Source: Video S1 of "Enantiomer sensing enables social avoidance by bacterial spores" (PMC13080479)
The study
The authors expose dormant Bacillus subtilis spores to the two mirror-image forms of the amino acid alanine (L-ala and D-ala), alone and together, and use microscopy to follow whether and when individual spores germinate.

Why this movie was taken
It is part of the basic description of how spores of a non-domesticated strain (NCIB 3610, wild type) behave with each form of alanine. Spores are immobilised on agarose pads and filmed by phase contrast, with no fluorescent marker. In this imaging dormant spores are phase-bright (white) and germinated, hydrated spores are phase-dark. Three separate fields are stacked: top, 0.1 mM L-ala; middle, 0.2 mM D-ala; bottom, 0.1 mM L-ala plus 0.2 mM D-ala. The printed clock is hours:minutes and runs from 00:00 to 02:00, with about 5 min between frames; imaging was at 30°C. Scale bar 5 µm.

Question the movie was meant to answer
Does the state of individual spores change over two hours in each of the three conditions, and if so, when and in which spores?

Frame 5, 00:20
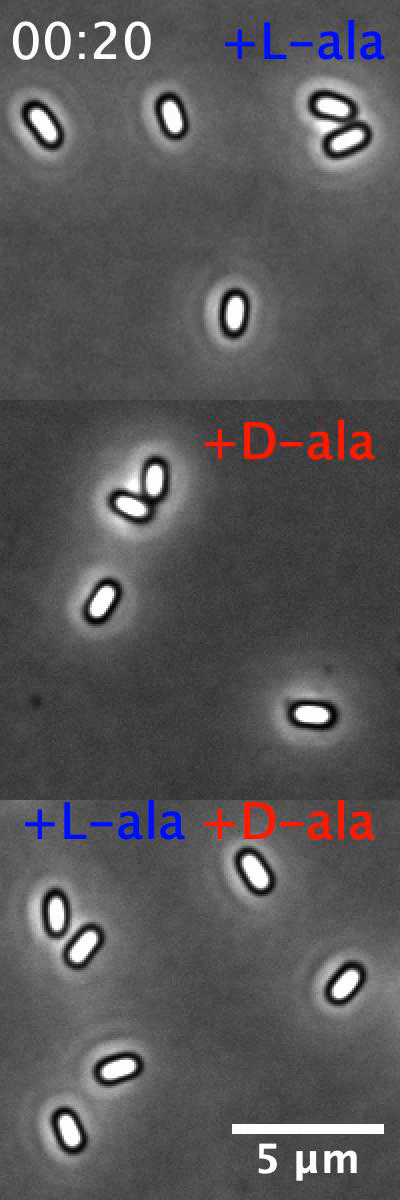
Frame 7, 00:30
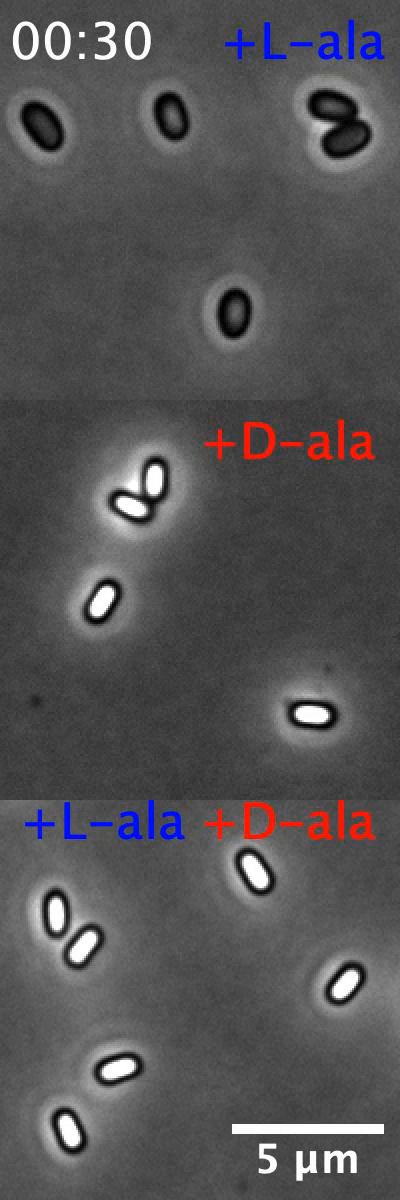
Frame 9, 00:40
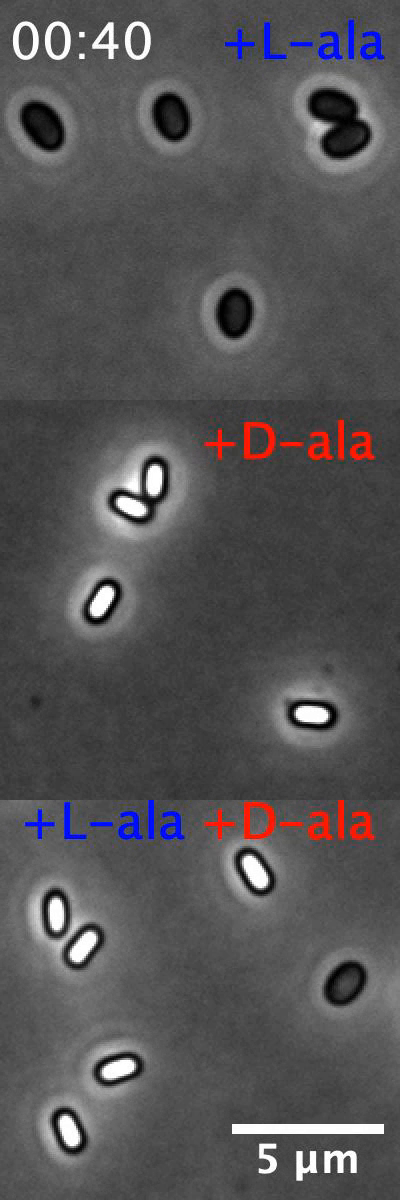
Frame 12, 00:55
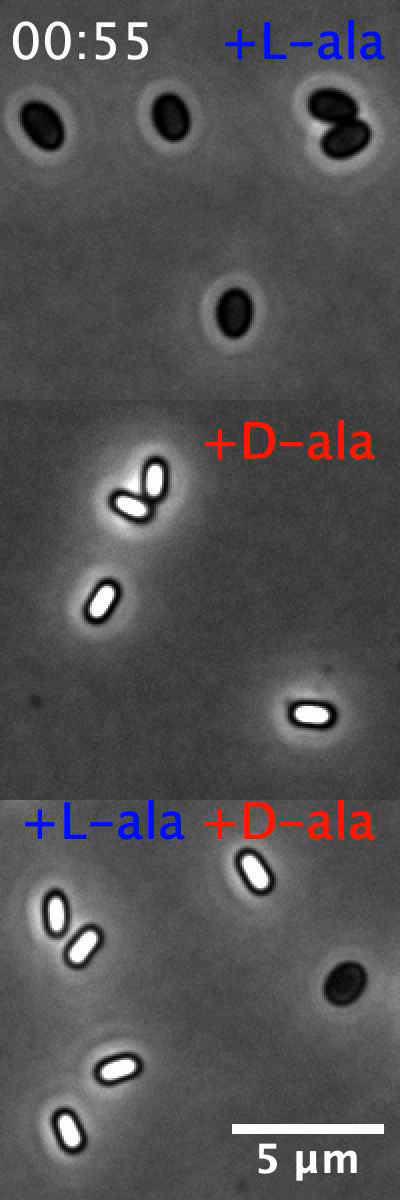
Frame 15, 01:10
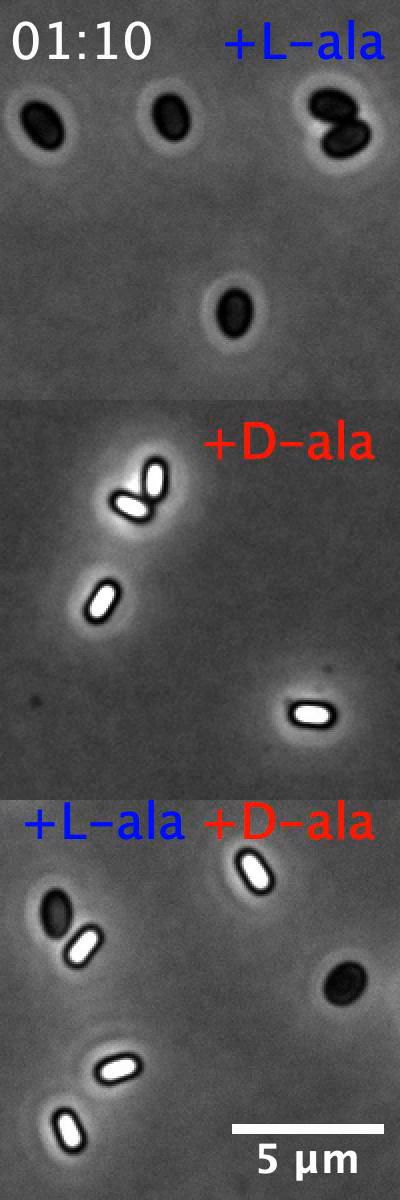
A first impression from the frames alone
A short pre-switch dimming precedes germination with or without D-alanine. Seen in frames: four of the eight germinating spores lost about 10-20% of their bright core area in the single frame before the main brightness drop, two with L-alanine alone and two in the mixture; dormant spores varied by about 5% at most (from the earlier notes). Inference: if a stage is caught about half the time at 5-min sampling, it lasts roughly two to three minutes. It does not look longer in mixed spores, even though their total wait was much longer. D-alanine would then lengthen the hidden wait while leaving a fixed pre-release step unchanged, so the dimming may be an early visible sign of commitment. Established knowledge: a slow early Ca-DPA leak before rapid release has been reported in other spores. Bright cores are saturated, so the true onset may be earlier.

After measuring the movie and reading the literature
Spores dim slightly just before they germinate
About half of germinating spores (4 of 8 in this movie, 33 of 67 in a second one) are slightly dimmer in the last five-minute frame before they turn dark, with or without the inhibitor D-alanine, which fits a slow first stage of germination already described in print.

What cannot be tested here comes first: these files have no chemical readout, no removal of germinant, 5-min sampling and cores clipped at white. The dimming is therefore real, but its cause and its link to commitment are inferred.

Spores about to germinate are often slightly dimmer one frame before they turn dark. This holds for 4 of 8 germinating spores in this movie, in exactly the named frames: bright-core area fell 12-22%, while 202 other bright spore-frames had an SD of 1.3% and never fell more than 6.2%. It appears at four thresholds. Co-field spores stayed within about 3% in the same frames, although the L-alanine field did show some optical change at frames 5-6. No dimming spore had a neighbour switching before it.

It repeats in the paper's only other movie: 33 of 67 germinating spores, 18 of 32 isolated ones, and only 4 of 67 in the frame before; never-germinating spores did so in 2.6% of frames. Dimmers were further through the fall one frame later (p=0.0005), as an ordered sequence sampled at random moments would give.

The visible shoulder averages about 3 min, by inference. D-alanine did not detectably lengthen it: 9/16 dim without, 24/51 with, varying unevenly with dose (10/18, 7/22, 7/11), and no relation to waiting time. A looser first pass even gave less visible dimming with D-alanine (42/94 against 29/47). Cleaning removed shoulders of 10 min or more and most early no-D-alanine germinators, so a 'fixed step' is compatible with the data, not shown.

The likely cause (about 70%) is the known slow phase of germination, in which part of the calcium-dipicolinate leaks before rapid release. It is measured in C. sporogenes by Raman and DIC and cited for Bacillus spores as a 15-25% leak starting at or near commitment; the commitment-to-release lag in B. subtilis is given as about 4 to 7.4 min. Early dimming as a sign of commitment is thus already in print. One smooth drop with a gradual start remains a real rival (about 22%).

The source paper plots the shoulder in 2 of 3 traces of Figure 2B, with L-alanine alone, without comment. What I did not find in the passages read is the comparison across D-alanine; key B. subtilis commitment papers were not opened. It is a small, unproved extension of a known stage, which unsaturated imaging every few seconds across D:L ratios would settle.

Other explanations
1) Mid-fall sampling of one smooth drop with a gradual start, no separate slow phase: about 22%. For: clipping plus 5-min sampling cannot separate a gradual start from two steps; dim depth spreads continuously (a check histogram); half the spores show no dimming; and the later-stage correlation in a check is expected under this rival too. Against: pile-up near 0.8-0.95 with few mid-values, and a two-phase course reported at 5-15 s resolution in C. sporogenes.
2) Focus or illumination drift: about 3%. For: L-field background wanders (75-86) and the dark ring deepens at frames 5-6 in all L spores, the frames of two of the four events. Against: co-field spores still bright in those frames change by only 0 to -3%, the two mixed-field events occur at other times, and D-ala-only spores stay within about 3%.
3) Halo from a neighbour that has just switched: under 3%. None of the four dimmers has a neighbour switching before it; without switching neighbours 27/59, isolated 18/32. Yet 6 of the 8 Video S2 spores with a switching neighbour were dim, so halo may add a few cases there.
4) Compression or temporal blending: under 2%. Video S2 has exactly 25 steps with clean jumps; one mid-hold frame was used per step.

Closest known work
Nearest opened: PMC5661016, C. sporogenes with L-alanine: slow leak of 5-10% CaDPA from T1, then rapid release at Tlag1, by Raman and DIC; it states about 20% leak before Tlag in other species' spores and that T1 is likely when commitment occurs. Same: slow then fast loss, most heterogeneity in T1. Differs: leak duration rose with slower germination (3.0, 7.1, 14.3 min across heat treatments) and was more obvious in slow germinators; no such trend here. No D-alanine comparison in the passages read.
PMC13186041 (opened by keyword), B. subtilis model: cites Wang, Setlow, Li 2015 for a 15-25% slow CaDPA leak beginning at or near commitment and ending at Tlag.
PMC12077093 (opened by keyword): commitment-to-DPA-release lag about 4 min (population) or 7.4 +/- 3.0 min (single B. subtilis spores), assumed nearly constant but affected by germinant concentration.
PMC3772816 (opened by keyword), G. stearothermophilus: temperature lengthens lag with little change in release time.
PMC11925240 opened by keyword, no match.
Not opened: Wang 2015 J Bacteriol, Yi & Setlow 2010 (PMC2897682), Zhang 2014 (PMC4054174); known only through citing papers, and they may contain D-alanine data.
Left as new: only the comparison of the visible dimming across D-alanine levels, which is underpowered.

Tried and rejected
First segmentation of Video S2 used too large an area gate and found 11 spores; discarded. The second found 315; some switch traces were contaminated (plateaus near 0.5), so a cleaned set of 67 was built. That cleaning (T-3 at least 0.95; T+1 at most 0.25; baseline 4-6 frames before the switch) removes shoulders of 10 min or more by design and cannot see slower leaks, which biases against finding lengthening by D-alanine; in the uncleaned set 5/81 were below 95% at T-3. It also drops spores germinating before frame 7, so most no-D-ala, high-L-ala spores are lost (16 of 67 remain at 0 D-ala). A check gave an apparent excess of dimming without D-ala (29/47 against 42/94, below -5%), against the 'no effect' reading in the direction of less, not more, visible dimming with D-ala; it was smaller and not significant in a check (12/21 against 31/60). A guessed PMC id for Wang 2015 was an unrelated paper.

